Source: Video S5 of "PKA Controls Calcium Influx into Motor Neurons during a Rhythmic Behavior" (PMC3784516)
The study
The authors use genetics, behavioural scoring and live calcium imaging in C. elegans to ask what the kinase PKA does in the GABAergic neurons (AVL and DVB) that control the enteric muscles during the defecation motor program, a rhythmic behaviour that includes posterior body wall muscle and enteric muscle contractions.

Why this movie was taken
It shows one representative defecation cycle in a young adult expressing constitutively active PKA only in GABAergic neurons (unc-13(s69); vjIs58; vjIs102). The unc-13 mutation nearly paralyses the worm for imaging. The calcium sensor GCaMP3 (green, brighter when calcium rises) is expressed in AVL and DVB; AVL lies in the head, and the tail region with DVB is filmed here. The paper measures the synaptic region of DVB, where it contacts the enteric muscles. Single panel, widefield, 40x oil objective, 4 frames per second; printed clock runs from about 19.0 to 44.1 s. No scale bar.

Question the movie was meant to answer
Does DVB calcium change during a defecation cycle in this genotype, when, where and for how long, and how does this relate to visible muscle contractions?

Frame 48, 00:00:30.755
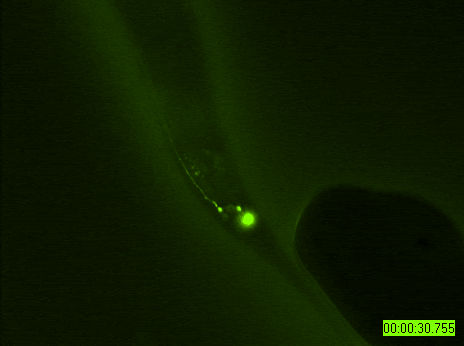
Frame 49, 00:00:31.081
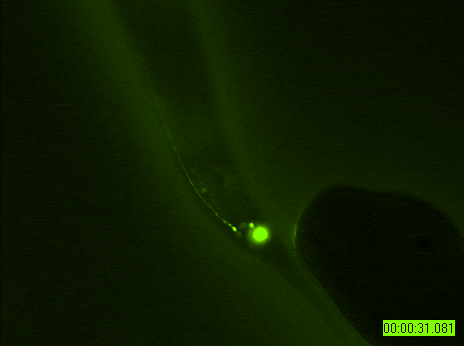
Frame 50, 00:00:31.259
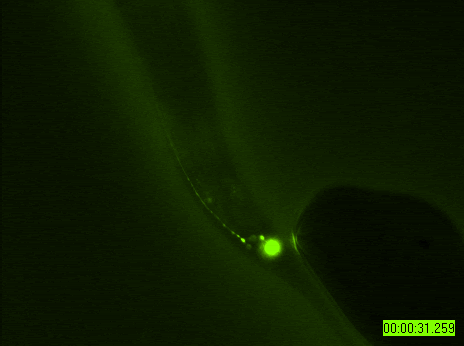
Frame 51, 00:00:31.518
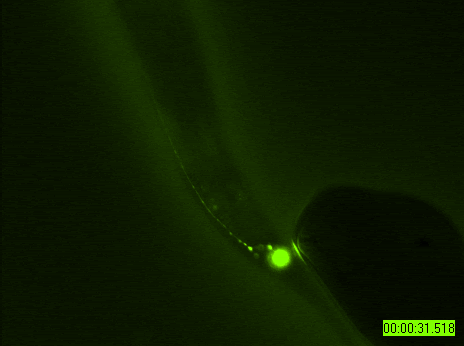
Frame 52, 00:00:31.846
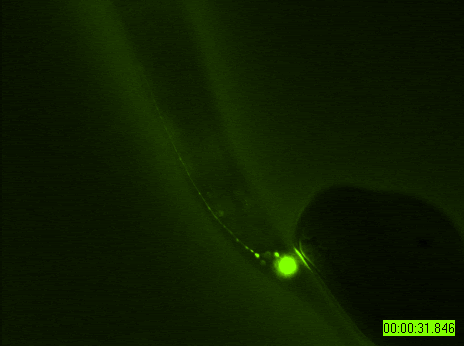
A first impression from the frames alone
DVB calcium forms a flat plateau of about 4 s and then switches off, instead of a short peaked transient. Frames: the beads strengthen at about 30.3 s. The unsaturated forward process stays at steady contrast until about 34 s, falls by half near 35 s and is almost lost by 36.5 s. The gut granules stay visible, so defocus does not explain the fall. Knowledge: the earlier notes give about 1.3 s at half height for the paper's wild-type film with the same sensor. Inference: slow clearance alone should give a decaying tail from the start. A level top followed by a delayed fall suggests influx that is held open and then ended, as in a regenerative plateau that PKA prolongs. This would place PKA's effect on what ends the event as well as on what starts it.

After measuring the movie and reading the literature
Active PKA holds a worm neuron's calcium plateau
In the one event filmed here, with the kinase PKA always on, calcium-sensor brightness in the DVB tail neuron of a worm rises, stays nearly level for about three to four seconds and then falls over one to two seconds, a shape the source paper already plots but describes only as a longer spike.

DVB is one of two GABA neurons that trigger expulsion in the worm's defecation rhythm. In this film PKA is always active in these neurons. The question is whether the calcium event has a flat top that ends late, and what that would mean. No voltage record or lower-affinity sensor is available, so the cause stays untested.

The shape is real in this event. I traced the process forward of the bead in every frame and subtracted local background. Three unclipped segments stay near their plateau mean from about 31.8 to 34.8 s, then reach half by about 35.3-35.6 s and under a fifth by about 36.3 s. Holding level and then decaying beats decaying from the start in 5 of 5 traces. Gut granules remain visible and background is steady, so focus and bleaching do not explain the fall. The top lasts about 3-3.75 s, and the end takes one to two seconds, so it is not an abrupt switch.

A long top recurs in 3 of 3 other films with active PKA, one event each. It is clearest in S12 (egl-19; unc-2): about 4 s nearly level, then a time constant of 0.83 s. S11 and the S6 near axon sag during the top. In 2 of 2 films without active PKA (S1, S7) the event spends about 1 s near its peak and falls with a time constant of about 0.7 s. S5 and S6 may be one animal, S11 and S12 lack a matched control here, and the shape fits were not run on these films.

Prolonged calcium entry is the likeliest cause, at about 65%. Slow clearance alone on a linear sensor would not give a level top. But the reader's inference is incomplete. A saturating sensor with simple decay fits as well or slightly better, although it needs calcium tens of times above the sensor's Kd. The fall is also slower in most active-PKA traces than in S1 and S7, so clearance may contribute. A regenerative plateau is plausible because DVB fires calcium action potentials (PMC9120479). That paper argues that DVB repolarises mainly by calcium-channel inactivation, against a potassium-channel target.

The source paper already plots this. Figure 5A and 5B show flat-topped spikes under active PKA, Figure 5D longer duration and 5E unchanged height. Figures 7 and S4 show it survives in egl-19; unc-2. The Discussion proposes longer channel opening, altered inactivation or slower clearance. What is left is the separation of plateau from decay in one film, a modest step.

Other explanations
1. Sensor saturation with ordinary exponential calcium decay (about 25%). For: a Hill curve (assumed n = 2.1) gives residuals of 617, 22, 10 and 8 in bead, A, B and C, against 624, 28, 15 and 8 for the hold model; and the paper finds duration changed but amplitude not. Against: it needs calcium about 33-59 times Kd at 31 s in bead, A and B, and about 1000 times in C (C is biased by the path floor). Reported dF/F0 of about 2-2.4 looks low for saturation but cannot exclude it, since resting and background light are unknown. Not settled.
2. Slowed clearance alone (about 5% as whole cause). Against: the level top in the main film. As a contributor it is supported: slower tau in S5 bead/A/B, S6 and S11.
3. Display clipping, focus or movement (under 5% together). The soma clips; the forward process does not, nor the S6 near axon or S11 process. Movement explains dips in frames 47-50, not the fall at 34-36 s: the soma moves about 1-2 pixels over frames 58-71.
4. A train of short spikes merging at 4 frames per s: not excluded; wild-type DVB action potentials last about 359 ms. This is a form of prolonged entry without one held plateau.
5. Part of the forward line may be the AVL axon (established anatomy, not tested). The bead next to the DVB soma has the same shape.
6. Strain or animal differences: few events, possible shared animal for S5 and S6, and unmatched background for S11 and S12. The paper's duration statistics (Figure 5D) argue against this for duration, but not for shape.

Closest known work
PMC3784516 (opened; source, nearest): same strain and film, flat-topped traces, duration statistics and both mechanisms. Left as new: only the separate measurement of plateau and decay in this film.
PMC9120479 (opened): DVB and AVL fire all-or-none calcium action potentials; wild-type DVB width about 359 ms. In AVL, unc-2(gf) lengthens the spike and the model has a voltage plateau with EGL-19 and UNC-2. The authors propose DVB repolarises mainly by calcium-channel inactivation rather than potassium conductances. Differs: in the passages read, no PKA manipulation and no seconds-long DVB plateau. It counts against the reader's potassium-channel idea.
PMC9692727 (opened at relevant passages; PKA review): repeats that PKA promotes DVB calcium entry; no shape analysis.
PMC11452489 (abstract seen only): calcium transients in cultured neurons often reflect plateau depolarisations; different system.

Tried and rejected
The first S12 region was misplaced and gave only noise; corrected in a check. The S6 mid-axon region had too little signal. The S6 near-axon decay fit did not converge, so its tau is not used. In S1, region centres during movement were set by hand and up to 4 pixels clip. Soma brightness was rejected because it clips. Segment D was not used for plateau length because it was still rising. Clipping, focus and bleaching were rejected as causes of the fall. Saturation could not be rejected.

